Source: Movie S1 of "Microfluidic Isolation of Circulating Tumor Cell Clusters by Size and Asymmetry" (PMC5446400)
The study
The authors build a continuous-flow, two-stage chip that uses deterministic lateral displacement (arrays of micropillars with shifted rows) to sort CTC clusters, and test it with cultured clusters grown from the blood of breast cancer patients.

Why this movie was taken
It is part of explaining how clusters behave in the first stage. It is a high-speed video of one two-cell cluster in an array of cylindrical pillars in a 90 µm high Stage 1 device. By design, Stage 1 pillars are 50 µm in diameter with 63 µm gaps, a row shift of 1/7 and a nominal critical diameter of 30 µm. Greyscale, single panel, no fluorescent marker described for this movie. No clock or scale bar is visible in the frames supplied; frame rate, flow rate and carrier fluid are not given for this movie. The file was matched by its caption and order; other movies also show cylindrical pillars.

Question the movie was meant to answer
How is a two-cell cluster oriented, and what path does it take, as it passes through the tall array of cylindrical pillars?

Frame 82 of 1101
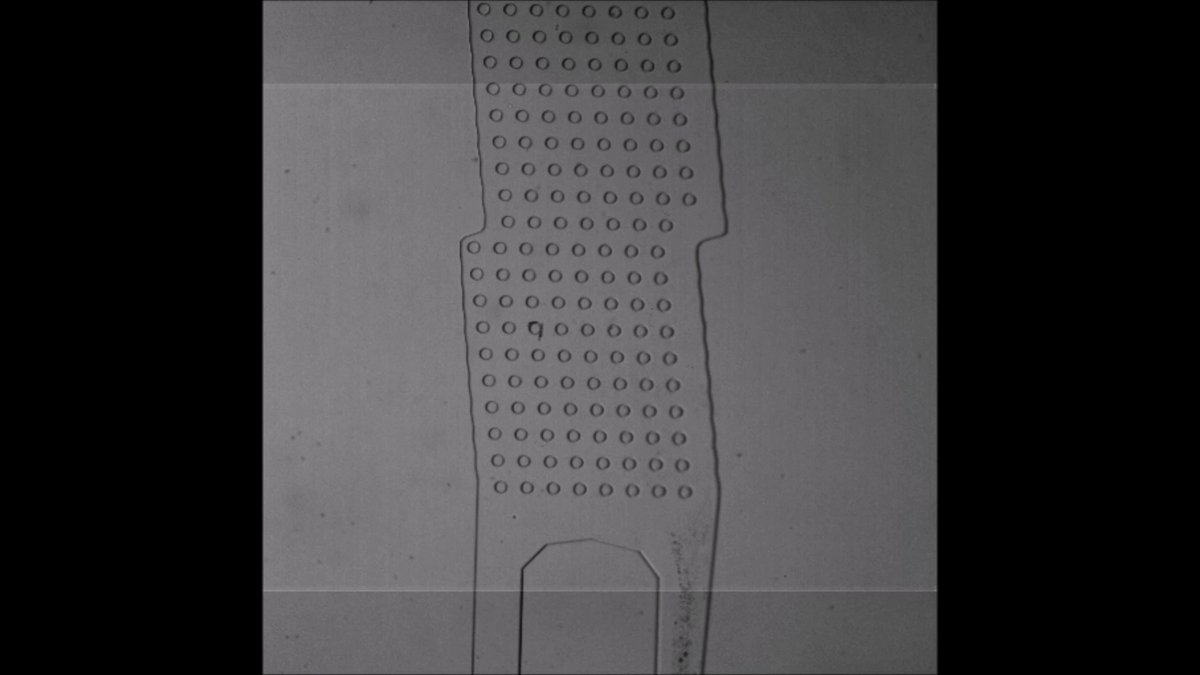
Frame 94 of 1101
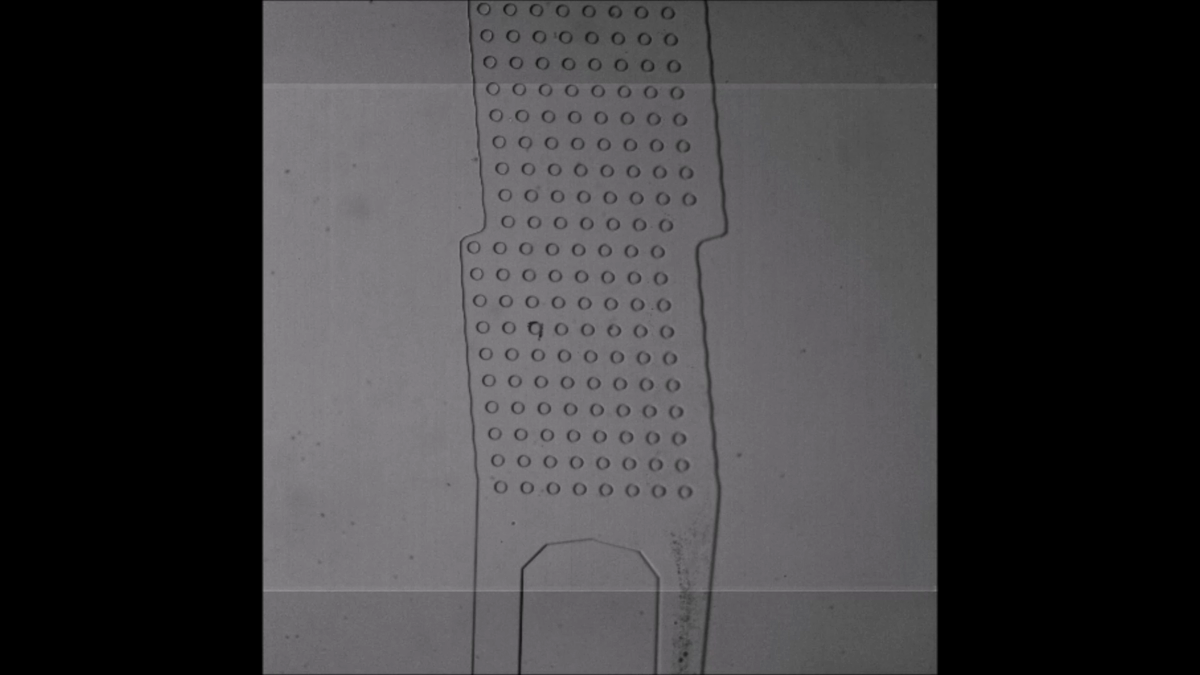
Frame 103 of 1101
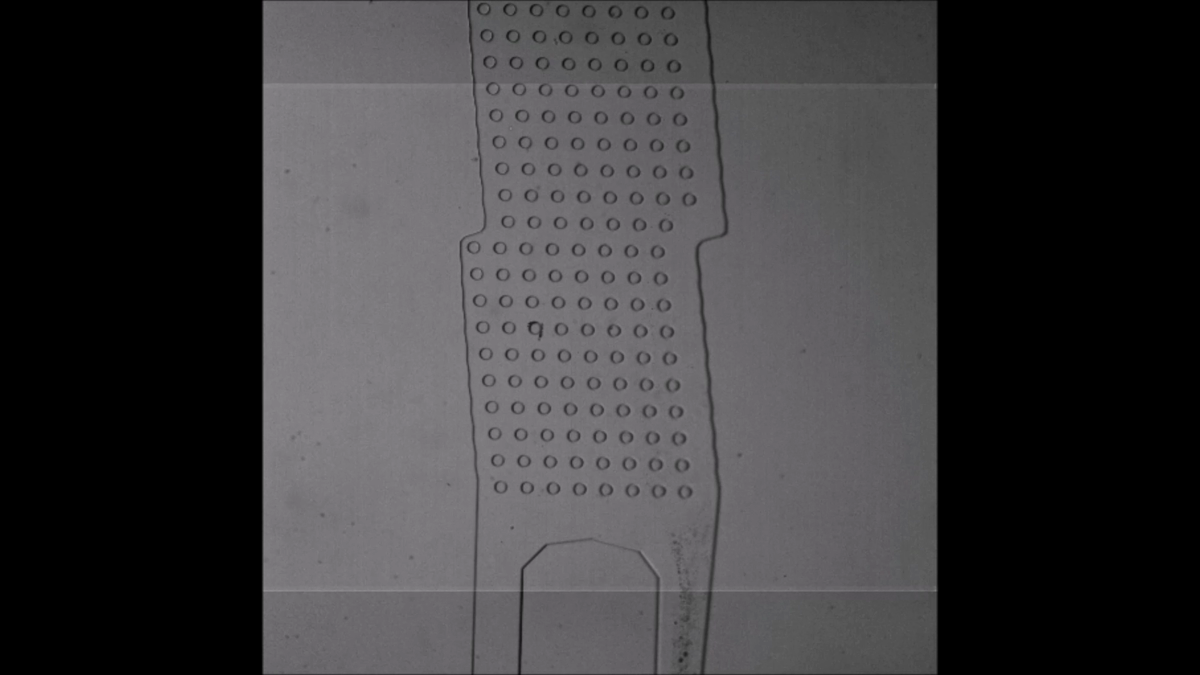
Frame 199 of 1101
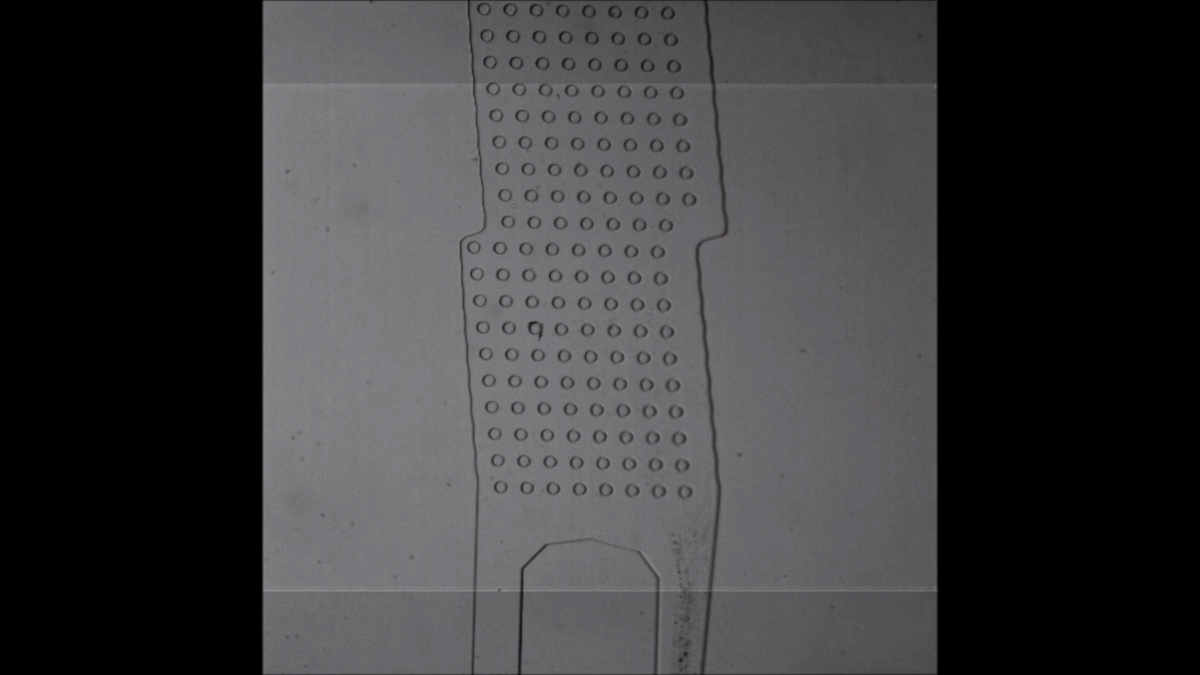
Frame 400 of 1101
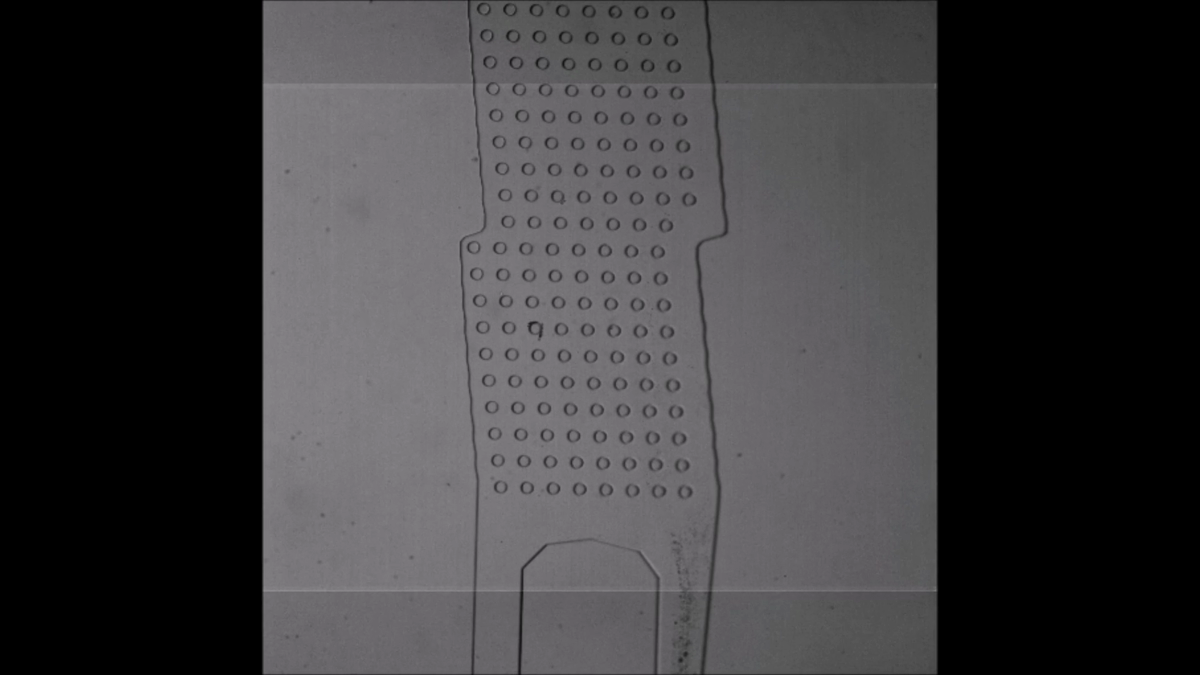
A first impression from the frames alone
The doublet flips at a nearly constant interval, which suggests a steady tumble driven by shear through the channel depth. Seen (times from my notes): the pair is end-on until motion starts at about frames 55-65, then crosswise and foreshortened near 125, and end-on near 191, 260, 869, 944, 1017 and about 1090. Outside the crossings the intervals are about 65, 66, 69, then 75, 73 and 73 frames, although pillars pass at changing distances. Between flips the axis lies mostly along the flow. Established: an elongated body in steady shear follows a Jeffery orbit, with long dwell along the flow and quick flips. Inference: one tumble in the flow-depth plane could explain both the lengthwise bias and the brief end-on dots. With aspect ratio about 2, a half-turn in 73 frames needs a shear of about 0.11 per frame. At about 2.9 um per frame in a 90 um deep parabolic profile, that places the pair roughly 25 um from mid-depth, or about 20 um from floor or ceiling. This is rough, because pillars alter the profile. The authors' 'vertical alignment' would then be a phase of a tumble, not a stable posture.

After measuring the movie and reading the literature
Two-cell tumor cluster tumbles end over end
In the one filmed passage through the tall pillar chip, a pair of tumor cells did not stay upright but lay mostly along the flow and shortened briefly to a dot about every 70 frames, as an elongated particle tumbling in shear would.

A chip that sorts clusters with rows of pillars measures whichever width the cluster presents sideways. The authors propose that in their tall first stage small clusters stand upright, or in similar alignments, and so present their short axis; they cite this movie. I measured what its one pair does. Depth was not imaged, and no second doublet is available, so everything about cause is inference.

I fitted two equal blobs in every distinct frame, calibrated with synthetic pairs. Away from its column crossings the pair lies mostly along the flow, shortens, and lengthens again. Six of seven shortenings, at about frames 193, 257, 867, 943, 1013 and 1087, reach a dot within resolution; the one at 123 is partial, crosswise and not darker. The five intervals are 70, 64, 76, 70 and 74 frames. The first reader's times and regularity hold. Seven flips show no detectable lock to pillar rows (p = 0.64), a weak test, and pace is too steady to tell time from distance.

A Jeffery orbit, the standard tumble of an elongated body in shear, fits both segments with aspect ratios 2.19 and 2.17, near the value of about 2 expected for touching spheres; uniform rotation fits worse. A cruder fit gave 2.82 and 2.24, so the precise match should not be leaned on. The axis also drifts in the image, so the orbit is not planar. The implied position, about 26-31 um from mid-depth, rests on an assumed flow profile and is untested.

During the crossings the pair never becomes end-on. It turns in the image plane, reversing sense twice, at about half the pace but with similar intervals. A single fixed-depth shear therefore cannot describe the whole passage; in-plane shear near pillars is the natural, untested, reading.

Upright posture is a passing phase for this pair: 16% of frames outside crossings are within 30 degrees of end-on, against 13% for random orientation, and 8% overall. The sorting conclusion survives, because a lengthwise pair also presents its short axis. The upright drawing in Fig. 1c does not describe this pair; other pairs are unknown.

None of five other movies can replicate this. In 30 um devices larger clusters did not collapse to a dot, a control confounded by cluster size.

The motion is of a known kind. Tumor-cell doublets tumbling with cycling aspect ratio were filmed in a straight inertial channel (PMC10145537); tumbling and flow alignment are described for red cells in pillar arrays. What remains is one measured case of a doublet in a pillar array, including the change of turning plane. The physics is ordinary.

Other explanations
1) Stable upright posture (the drawing in Fig. 1c): about 3%. Within 30 degrees of end-on for 16% of frames outside crossings, 8% overall.
2) 'Vertical axis' in the caption means along the image, that is along the flow: possible for the caption; the text and Fig. 1c say z, though 'other similar alignments' covers lengthwise travel.
3) Flips set by individual pillars or rows: about 12%. No lock in 7 events (p = 0.64), a weak test; 1 of 7 (frame 123) is partly in-plane.
4) Uniform spin or random reorientation: about 3%; ratio 1 fits worse in both segments.
5) Artefact of duplicates, blur or fit floor: about 2%; injections and raw crops argue against.
6) Kayaking or inclined orbit: a variant that is not excluded, since the image angle drifts between flips.

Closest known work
Nearest: PMC10145537 (passages opened): A549 cell doublets in a straight 160 x 50 um channel at Re 48 show z-tumbling, y-tumbling (aspect ratio cycling between 1 and 2), hybrid tumbling and kayaking. Same: projected length of a cell doublet cycles. Differs: inertial flow, no pillars. What is left as new: a measured flip interval and a switch of turning plane for one doublet in a pillar array.
PMC5052630 (passages opened): red-cell tumbling in thick and thin DLD devices governs transit; a thin device suppresses reorientation. Differs: deformable discs; no tracked flip interval in what I read.
PMC4213443 (passages opened): shear aligns non-spherical particles along the flow in DLD, including red cells in a deeper device. Differs: no periodic flips.
PMC5446400 (source, opened): claims z or similar alignment.
PMC8951003, PMC8000912, PMC7770818, PMC11515904: search hits only, not opened.

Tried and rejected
First fit with free blob amplitudes misread true zero separation and gave aspect ratios 2.82 and 2.24; replaced by an equal-amplitude fit. Row locking tested, not found in 7 events. 'Constant in time' versus 'constant in distance' not separable: CV 6.5% vs 8%. Other doublets sought: two further particles in S1 were seen only as streaks, orientation not measured; S4 too coarse. Could not be run: side view, known-depth doublets, second doublet, pace variation. Eight abstract searches found no report of periodic tumbling of a tumor-cell doublet in a pillar array; this is a limited search.

